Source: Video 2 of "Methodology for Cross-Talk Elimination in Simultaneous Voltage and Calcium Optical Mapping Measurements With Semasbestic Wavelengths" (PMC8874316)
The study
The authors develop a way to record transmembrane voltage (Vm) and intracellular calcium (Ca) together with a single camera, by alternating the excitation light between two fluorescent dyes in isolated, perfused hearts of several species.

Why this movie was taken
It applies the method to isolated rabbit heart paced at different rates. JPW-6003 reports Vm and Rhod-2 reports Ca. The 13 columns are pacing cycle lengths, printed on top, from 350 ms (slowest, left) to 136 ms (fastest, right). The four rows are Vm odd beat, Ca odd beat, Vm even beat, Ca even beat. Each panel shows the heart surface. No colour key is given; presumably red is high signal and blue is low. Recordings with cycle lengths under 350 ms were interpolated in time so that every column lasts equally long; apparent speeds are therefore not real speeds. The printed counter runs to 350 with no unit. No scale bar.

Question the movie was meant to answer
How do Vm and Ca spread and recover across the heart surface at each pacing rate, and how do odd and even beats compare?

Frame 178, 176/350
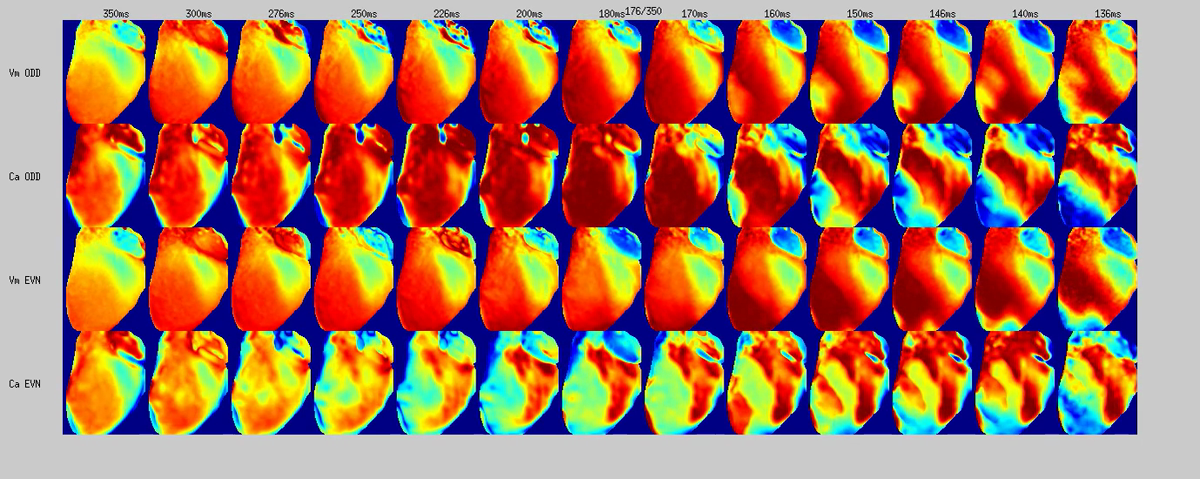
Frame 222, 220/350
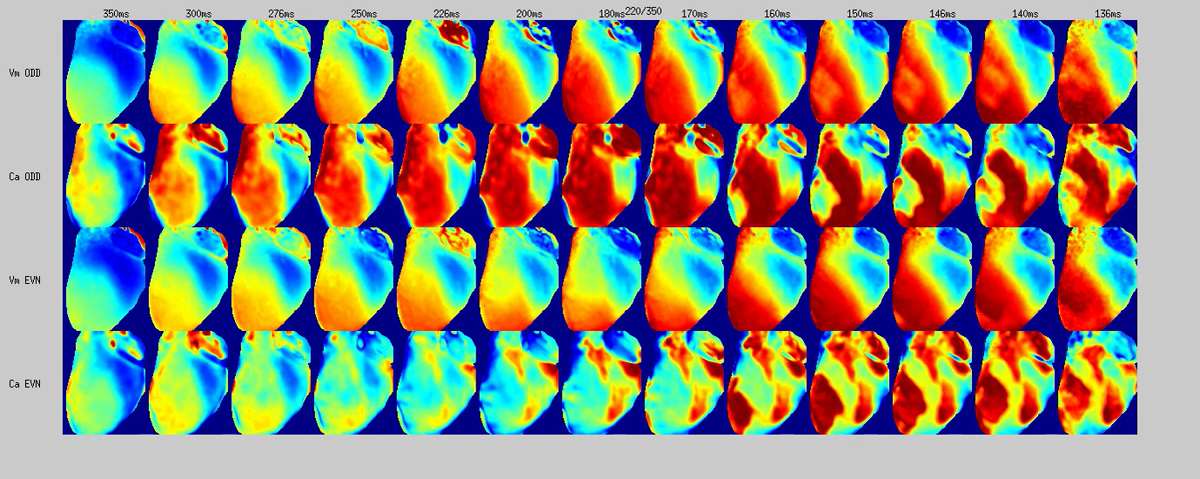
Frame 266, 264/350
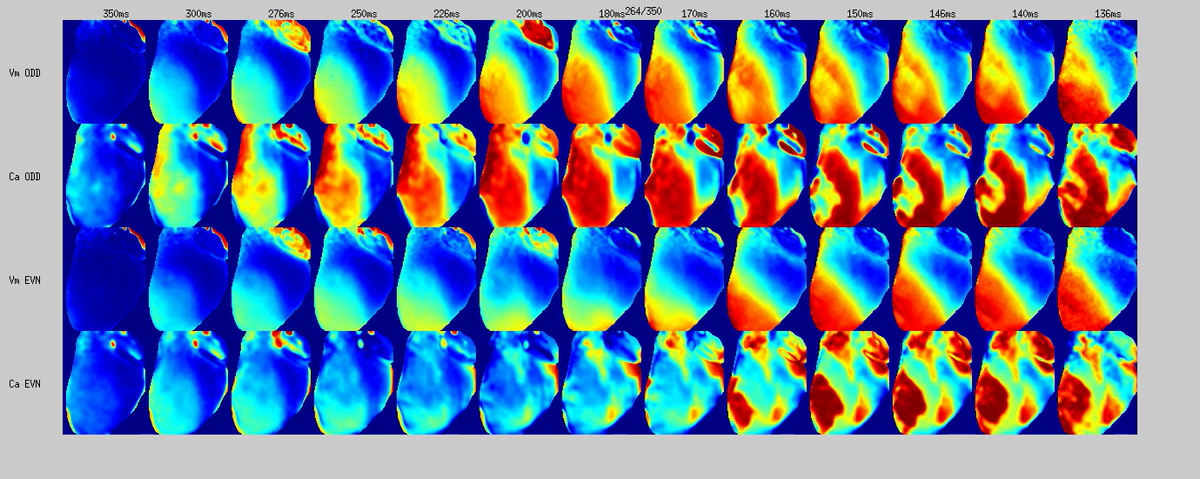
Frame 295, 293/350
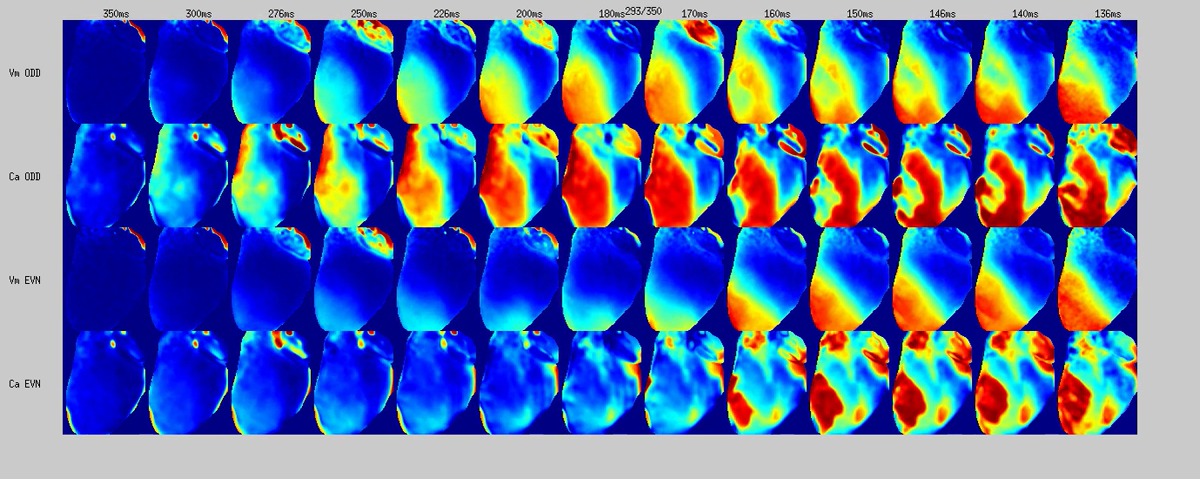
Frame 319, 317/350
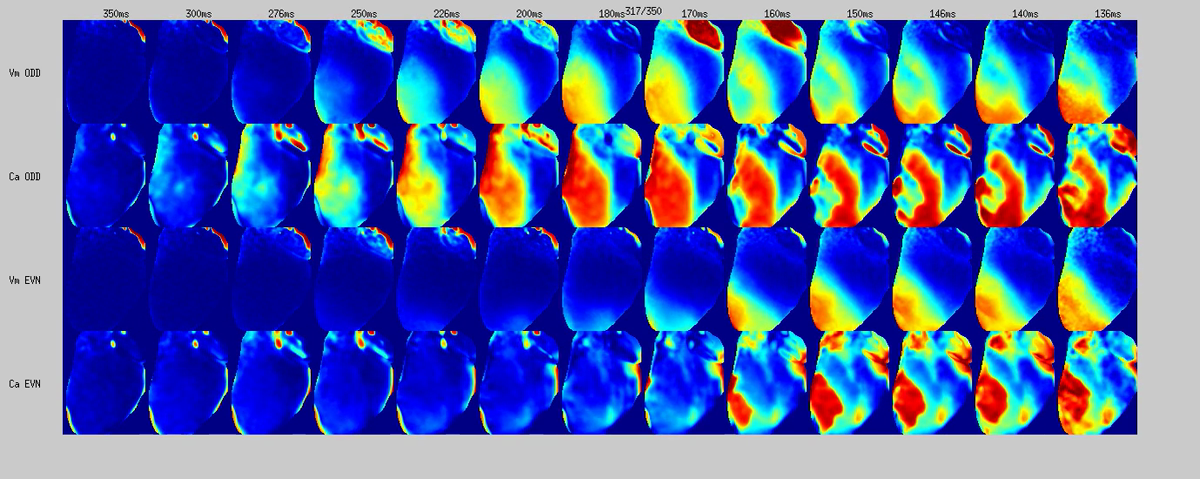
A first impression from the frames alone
Appendage excitation falls into two latency groups, about 135-140 ms and about 190-207 ms after a ventricular stimulus. Frames: at 276 ms the appendage depolarizes on both beats near clock 176 and again near clock 240-250, roughly 50 ms later after rescaling. At 250 and 226 ms a late firing appears near clock 280-293 and 317-330, which rescales to about 200 ms. The notes left the 180 ms odd firing unexplained, but it falls about 206 ms after the preceding even stimulus, so it fits the same late group. An independent atrial rhythm should not hold a similar delay at four cycle lengths. Inference: retrograde conduction may use a fast and a slow AV-nodal route on different beats, with averaging drawing both into one cycle. This would also explain two firings closer together than atrial recovery should allow. Rivals are averaging of a longer Wenckebach-like sequence, and motion.

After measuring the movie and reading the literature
Averaged movie hides stepwise ventricle-to-atrium conduction failure
In one paced rabbit heart the atrial appendage usually fires about 121-158 ms after the ventricular stimulus, but at four pacing rates it also, or only, fires about 190-208 ms after it; the double firings in one cycle are best read as different beats averaged together.

The late appendage firings are real, but they are not two fixed delay groups, and neither the beat order nor the pathway can be tested in this averaged movie.

I put each column on a real-time axis. The appendage fires once per beat at 350 and 300 ms, 121-132 ms after the stimulus. At 276 ms both beats show firings near 138 and 190 ms. At 250 ms odd beats fire at 134 and 207 ms and even beats at 190 ms only. At 200 ms only the 140 ms delay remains. From 170 to 136 ms one firing per two beats lags by 140-158 ms. The 180 ms column stands alone at 206 ms. So late firings occur in 4 of 13 columns of one heart.

In 22 of 24 events calcium follows voltage by 12-17 ms, and in 20 of 24 the ventricle is quiet at that moment. All 7 late events sweep the appendage as the early ones do.

The better account is backward conduction faltering with rate, folded by averaging. Stacking is the authors' described practice. At 250 ms a 4:3 Wenckebach sequence (134, 190, 207, blocked) predicts three half-height firings and no early even one. Heights are 0.43-0.58 by two methods, and the missing firing is at most 0.06 of a seen one. At 276 ms all four firings are also near half height, so the pair 50 ms apart belongs to different beats, not to a refractory atrium firing twice.

Several measurements do not fit. Action potentials at 250 ms should be longest after the pause, and the fitted ones are shortest; the control for that test failed too, so it decides nothing. The height scale misbehaves at fast rates, giving 0.7-1.9 where 1 is expected. The 276 ms firings sum to 0.82, 0.92 or 1.07 per beat by three estimates, more than simple 3:2 block allows (0.67). That leaves two discrete delays at near 1:1, a recording that changed delay midway, or a longer cycle. One 226 ms event is unexplained.

The reader's fast and slow routes remain possible but unproven. Ordinary decremental conduction also gives a large first step, and a 50 ms jump does not identify a pathway switch. Video 1 repeats the early delays in 6 of 6 columns but shows 137 ms, not 206, at 180 ms; it lacks 226-276 ms.

The source paper's five figures and the text passages examined concern dyes, filters and ventricular alternans. The nearest paper opened is a rabbit nodal model with forward Wenckebach. What is left as new is a backward series in one heart: a new case of a known kind. Unaveraged traces would settle the order.

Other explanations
1. Fast and slow AV-nodal routes (the reader's idea), about 30%, as a mechanism under the Wenckebach pattern rather than instead of it. For: two sharp delays at 276 (normalised upstroke 0.075-0.086 against 0.095 at 300) and the lone 206 ms delay at 180. Against: ordinary decremental conduction also makes a large first increment; two late delays at 250; no late firing at 200; the 206 ms delay absent at 180 in Video 1. The same appendage map for both groups says little, since the appendage is far from the node. Untested.
2. Two true atrial firings on every beat, 50 ms apart: under 5%. Each would be full height; 4 of 4 at 276 measure 0.38-0.57.
3. For the 276 column only: two regimes in one recording, or delay alternans with parity slips, about 50%; a longer cycle such as 5:4 with both delays (0.4 each), about 30%; 3:2 with scale error, about 20%.
4. Independent atrial rhythm: under 5% for the main events, because it would average out. For 180 O26 a locked atrial rhythm near 360 ms is about 20%. 226 E105 may be such a beat or a fitting artefact of overlapping events.
5. Motion or ventricular bleed: under 3% for the 20 events with a quiet ventricle; less cleanly excluded for the other 4 (180, 146, 140, 136), where only Ca timing, maps and odd/even contrast help. Bleed does make the early plateau.

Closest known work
Nearest: PMC10036810 (opened passages), a rabbit AV-node model with dual pathways; in its forward 5:4 Wenckebach the first beat after block uses the fast pathway, then there is a transition to the slow one. Same: a progression like the 250 ms column. Differs: forward, simulated. Left as new: a backward series over 13 pacing rates in one optically mapped rabbit heart, including the 276 and 180 ms columns.
PMC10154624 (opened passages): optical mapping of rabbit AV node, Wenckebach under rapid atrial pacing; forward, nodal recordings.
PMC11009421 (opened passages): rabbit AV-node preparations; a conduction jump is not the fast-to-slow switch, which cautions against the pathway reading here. Forward.
PMC4224508 (opened passages): 3D rabbit atrial model; backward conduction by both pathways, then slow only after fast block. No steady-pacing series.
PMC11782234 (opened passages): model with retrograde protocols; mentions nodal alternans, and cites no apparent difference in retrograde refractory period between pathways.
PMC7896456 (abstract only): human para-Hisian pacing.
The search covers open papers by title and abstract only; older rabbit retrograde-conduction studies were not reachable.

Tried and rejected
Simple 3:2 at 276: disfavoured, not excluded (measured 0.38-0.57 against 0.33; synthetic 0.33 is recovered as 0.33-0.34, a check, but that test cannot see scale drift between columns). Action-potential duration as a test of beat order: nominally contrary and its control failed. Ca-based fractions: too scattered. A first synthetic run gave no value for 0.33 because of a box with no ventricular bleed; repeated without that box. 136 ms O22 as anomalous: rejected, it continues the 2:1 series at 158 ms. 226 E105 as a third delay: not accepted. Motion: rejected for most events. Repeated frames: none adjacent; two out-of-order frames at the start dropped.

